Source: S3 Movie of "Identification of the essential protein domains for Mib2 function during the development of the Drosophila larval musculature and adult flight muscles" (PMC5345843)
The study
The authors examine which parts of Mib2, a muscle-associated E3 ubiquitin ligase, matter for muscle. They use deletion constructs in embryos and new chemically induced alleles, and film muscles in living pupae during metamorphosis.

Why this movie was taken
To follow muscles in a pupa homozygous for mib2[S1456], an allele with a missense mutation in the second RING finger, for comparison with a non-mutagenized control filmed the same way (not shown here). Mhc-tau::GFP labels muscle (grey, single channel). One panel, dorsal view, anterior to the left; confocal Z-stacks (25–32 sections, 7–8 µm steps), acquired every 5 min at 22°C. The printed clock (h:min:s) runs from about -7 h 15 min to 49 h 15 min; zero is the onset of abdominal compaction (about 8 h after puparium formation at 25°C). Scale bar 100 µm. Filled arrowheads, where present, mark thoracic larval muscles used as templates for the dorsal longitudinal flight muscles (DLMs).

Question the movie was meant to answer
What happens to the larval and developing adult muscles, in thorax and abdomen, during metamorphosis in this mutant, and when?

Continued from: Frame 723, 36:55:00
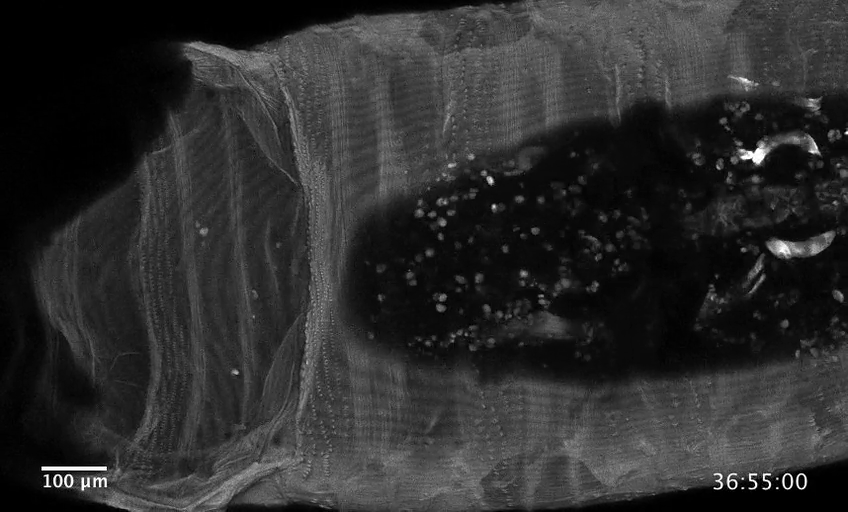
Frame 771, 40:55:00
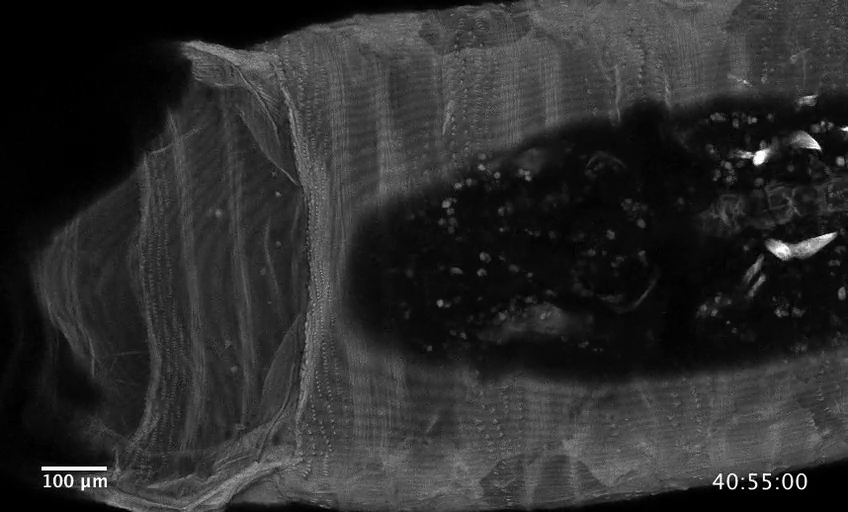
The thorax gains new muscle-like structures while its template-derived DLMs do not return. Thin, curved profiles emerge on both sides of the posterior thorax, faint by about 37:05 and clearer through 38:55, and both persist. Their paired position suggests forming wing-heart muscles, which pump haemolymph through the adult wings, but folded cuticle of the scutellum, the rear plate of the thorax, could look similar. The DVM remains beside the empty DLM region, which further weakens sinking as the explanation for the loss.

The heart's anterior fibres resolve into a crossing network by about 38:55, consistent with assembly of adult cardiac muscle or with the heart moving closer to the imaged depth. The detached abdominal fibres beside it change shape slowly: the arch tapers to a wedge and the crescent straightens to a point, while the forked remnant keeps its two arms. They retain Mhc-tau::GFP without obvious fragmentation. Fewer spheres are detectable in the thorax, and those that remain move less from frame to frame than they did a day earlier, fitting digestion or clearance of debris and the filling of the thorax by tissue.

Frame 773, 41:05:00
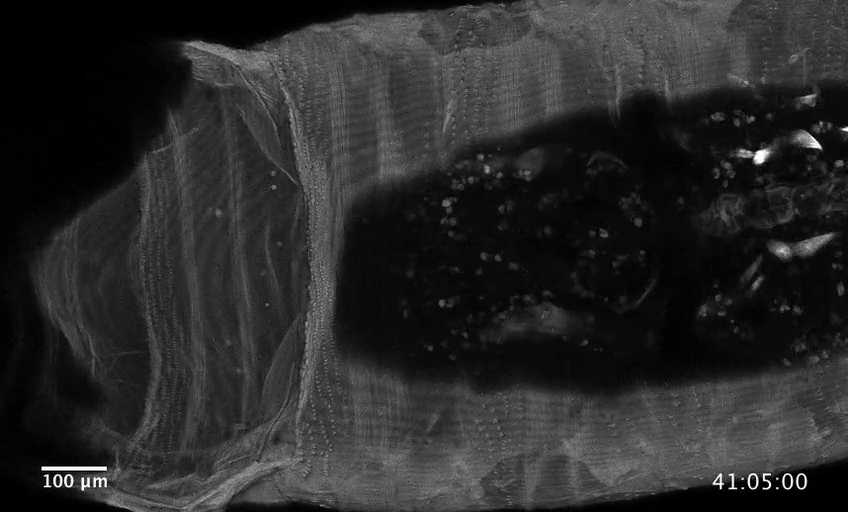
The muscles probably changed little in these 10 minutes; the imaged volume seems to have shifted deeper, since less of the overlying case is included while most thoracic spheres stay within about their own diameter of their earlier positions. That depth change is useful. The clearer DVM persists, and the rounded body on the opposite side, the other muscle labelled DVM at 35:00, becomes clearer, yet no DLM fibres appear between them. This further weakens sinking as the explanation for DLM loss.

In the abdomen, the heart now shows a scalloped, cell-like outline instead of a crossing network, and the pointed fibre beside it shows a knob joined to a tapered piece. Both probably reveal a deeper level of the same structures, although heartbeat or recoil could contribute. Some of the slow shape changes I described in the detached fibres may therefore also have been depth effects. The nearly fixed spheres suggest little haemolymph flow here, or debris lodged in tissue.

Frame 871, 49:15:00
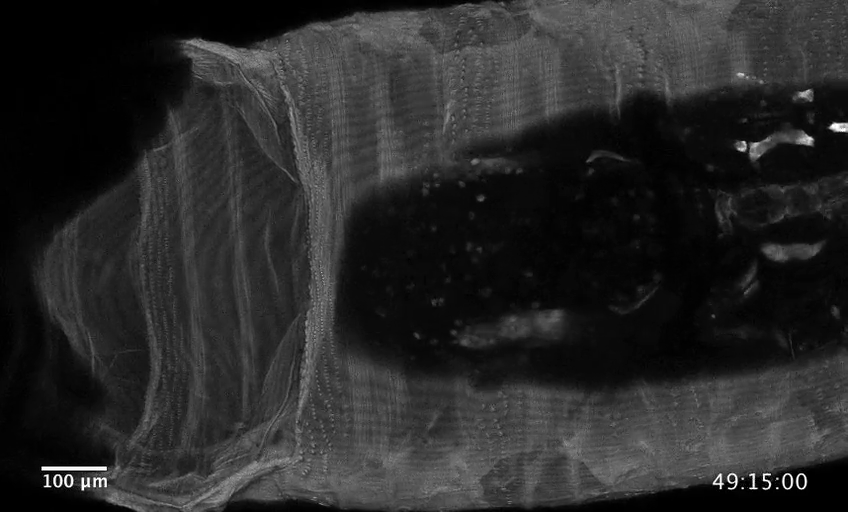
The flight-muscle field still holds no DLMs at the end of the film. In the control film at 49:15, DLMs lie beside the DVMs on both sides, so the loss here is lasting. The clearer DVM instead grows brighter and more elongated, with uneven internal structure by 49:15, and its partner becomes a thin band at the opposite edge. Muscle formed without larval templates therefore probably continues to develop, although a depth change could contribute.

The loose spheres thin out and dim gradually in both thorax and abdomen, fitting debris digestion. The heart keeps its scalloped outline, and transverse fibres sharpen at its anterior end. The detached fibre beside it merges its knob and taper into a blunt bar over hours, so I leaned too far toward depth effects: some of this rounding is probably real. The other remnants persist undigested, whereas the control's persistent muscles are still long, striated strands spanning their segments. A few fine lateral lines appear late and could be adult abdominal fibres or bristles. The absence of a clear dorsal adult set is not yet a defect, since in another control filmed for longer these muscles are obvious only by about 64 h.

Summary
Metamorphosis dismantles most larval muscles, spares a few, and builds adult muscles partly on the survivors. In this mib2[S1456] pupa the first steps run as in the control film. The anterior muscle sheet retracts over about an hour (-7:15 to -6:15) and the rest of the doomed thoracic muscle fragments by -2:55, while three DLM templates per side are spared. Dorsal fibres near the midline fray and collapse from about -3 h, then the lateral sheets break into sarcolytes between about 4 and 8 h. Around clock zero the abdomen compacts, moving back by some 600 µm and stopping by about 1:15, and the templates travel back intact with the thorax. They lengthen to about 210-220 µm (8 to 14 h), then shorten and show lengthwise lines, but only to about 145-150 µm at 24 to 26 h, against about 100 µm in the control. They re-extend to about 195 µm by 30:45 and disintegrate from about 31 h; nothing is left by 36:55. A DVM appears from about 20:30 and persists to 49:15. Persistent abdominal muscles, which stay long and anchored in the control, waste or round up here. The heart is recognisable to the end, and the free debris slowly dwindles.

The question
The movie, read beside the control film, answers most of it. Early histolysis, template selection and compaction look normal. Two failures look mutant-specific. First, DLMs compact incompletely and then fall apart during re-extension (31:05 to 36:55; still absent at 49:15), while DVMs remain. Second, persistent dorsal abdominal muscles lose their anchorage and recoil or waste (14:25, 20:00-21:00, 27:05, 49:15). The fraying of midline dorsal fibres from -3 h is scheduled histolysis, also seen in the control, and not a defect. DLM splitting is suggested by the lengthwise lines; myoblast fusion is not shown. Adult abdominal muscles cannot be judged, because the film ends before they are obvious in controls. This is a single mutant pupa.

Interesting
1. DLMs are lost just as they re-extend, after stopping at about one and a half times the control's minimum length, while neighbouring DVMs survive. DLMs depleted of yki also fail to shorten and then disintegrate on stretching (PMC4785973). Incomplete compaction or weak attachments may leave them unable to bear tension. The timing and contrast are clear; the cause is a guess. Test with live imaging of muscle, tendon and integrin markers, and muscle-specific Mib2 rescue.

2. Persistent abdominal muscles become blunt rods that remain to 49:15. AMPKα RNAi likewise makes these muscles detach and round up (PMC4855724), although those spheroids later disappear. Loss of attachment is likely, but no attachment marker is present. Test by tracking individual internal oblique muscles with tendon and integrin markers, and by staining for caspase activity and autophagy.

3. Compaction proceeds on time although dorsal fibres near the midline are collapsing: the muscle edge retreats 200-300 µm by 0:05, then 115-140 and about 100 µm in successive 10-minute intervals. The persistent muscles, which normally shorten to about half their length at this event (PMC4785973), may supply the force, so they probably still work and are attached then, and their anchorage fails only later. Test with calcium imaging and silencing of muscle groups.

